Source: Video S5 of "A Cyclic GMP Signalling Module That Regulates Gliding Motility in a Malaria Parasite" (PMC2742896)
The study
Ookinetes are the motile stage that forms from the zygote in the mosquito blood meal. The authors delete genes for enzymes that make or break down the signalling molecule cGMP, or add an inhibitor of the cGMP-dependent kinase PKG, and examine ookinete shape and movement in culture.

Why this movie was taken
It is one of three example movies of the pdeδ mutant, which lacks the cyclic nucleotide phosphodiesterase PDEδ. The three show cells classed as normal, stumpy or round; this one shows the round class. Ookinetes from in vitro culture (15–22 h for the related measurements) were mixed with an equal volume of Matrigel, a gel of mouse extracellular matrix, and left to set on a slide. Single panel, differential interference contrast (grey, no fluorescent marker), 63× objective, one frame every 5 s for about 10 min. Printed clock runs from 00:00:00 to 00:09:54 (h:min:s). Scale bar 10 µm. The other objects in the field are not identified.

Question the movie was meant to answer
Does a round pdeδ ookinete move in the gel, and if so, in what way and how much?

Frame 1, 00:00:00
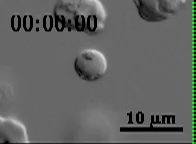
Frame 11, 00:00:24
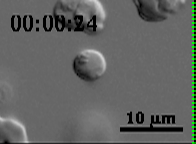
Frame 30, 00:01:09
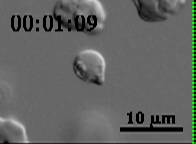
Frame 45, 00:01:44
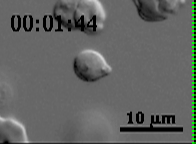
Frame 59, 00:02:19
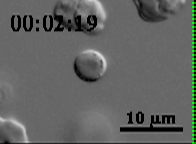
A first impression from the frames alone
The round cell spins for ten minutes with almost no travel. Seen: landmarks return about every 140-175 s, the body centre stays within about 0.4 µm of its start, and neighbouring cells stay still. Inference: the gliding motor probably still works, and the lost crescent shape prevents torque from becoming thrust. Equatorial surface speed, near 6 µm/min if the period is right, would be close to reported gliding speeds. The cause is unproven, because there is no motor-inhibited round cell and only one cell is shown.

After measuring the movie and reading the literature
Round mutant malaria ookinete spins in place
One malaria ookinete that has lost its banana shape turns steadily on the spot in a gel, about once every two and a half minutes and with no reversal detected, which the original paper already reports and measures in such cells.

No round cell with its motor blocked appears in the movies or the figures opened, so the cause of the spin is untested. What is seen is one round pdeδ ookinete, in one movie, turning for ten minutes.

The file's 250 frames are about 120 real images shown in duplicate. The cell's internal pattern returns after 155 s and 310 s, with single returns at 140-180 s, or about 3.9 turns. In 12 of 12 windows from 180 s on, later turns match earlier ones played forward better than backward, and two windows reaching the end agree; one early window is uninformative. The fitted centre strays at most 0.35-0.53 µm across four outline thresholds, though a cruder mask gives 0.67 µm. Neighbours keep their appearance. The observation is confirmed, with the travel limit slightly loosened.

None of the other four movies shows a round cell, so repetition cannot be tested. Wild type, normal and stumpy pdeδ cells travel; the gcβ cell does not turn periodically.

One-way turning beside still neighbours makes motor-driven rotation the best reading, about 85% likely. In the same gel, elongated ctrp cells and PKG-inhibited wild type scarcely move, which supports it only indirectly. That lost crescent shape alone prevents thrust is partly supported: the electron micrographs also suggest that microtubules run around the cell, and this movie cannot separate the two.

The source paper reports this. It says round cells rotate rapidly on the spot, cites this video, and plots forward and rotational speed for many cells. Its Figure S4 even draws a tight helical path on a round cell. The finding is not new.

One detail is not measured in the passages and figures I opened. In a spin about the front-back axis the small bump would stay at a pole. Here it swings through about 90° of image angle, disappears and returns. Rigid-rotation fits put it about 44° from the spin axis; turns 1-3 alone give 43°, 44° and 46°. The fourth, incomplete turn goes against this, giving 30°, and the whole-movie fit is loose and misses the last 40 s. So the tilt is a claim about three of four turns of one cell. It may mean that the net motor direction is oblique, which is untested; handedness cannot be read. The nearest other paper opened, PMC4286792, links cell shape to helical gliding and shows no spinning round cell in the passages read. Tracking bump and axis in many round cells, with and without a motor inhibitor, would settle both points.

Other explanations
1) Passive turning by gel flow: about 3.9 one-way turns beside still neighbours in a set gel argue against; not excluded by a killed control; about 5%. 2) Display artefact or looped frames: duplicates exist, but the clock advances, the period varies and turns differ; <1%. 3) Cortical wave or shape change rather than whole-cell turning: tip and pigment return together; the fit is only approximate; about 5%. 4) Loss of crescent shape alone, tracks normal: not separable here; the paper's EM favours reorientation, PMC4286792 stresses shape; about 35% as the main cause.

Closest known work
Nearest: PMC2742896 (source, opened): same movie, same observation, same explanation. What is left is only the measured tilt of the spin axis in one cell. PMC4286792 (opened, passages): 3D ookinete tracks, mostly left-handed helices with period 1.6 min; rounder IMC1h-null cells lose helical motion but move straight; cites Vlachou 2004 for 'stationary rotation', which I did not read. PMC3402405 (opened, keyword search): no match for rotation or spinning. PMC9719560 (opened, passages): APR2 loss, detached microtubules and poor gliding; no spinning in passages seen. PMC3484397 (opened, passages): review, pdeδ cells spherical with a motility defect. PMC3942320 (opened): only a methods passage matched.

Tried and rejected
Reversal in the last turn: the tip seems to run backwards at 560-595 s, but pigment keeps its order and forward matching wins to the end, though by less than in most turns. Tip on the spin axis (10° or less) or equatorial (80°) fit worse in whole-movie or turns 1-3 fits. Handedness: both signs fit equally because depth is ambiguous. Raw correlation: too insensitive because of DIC shading.

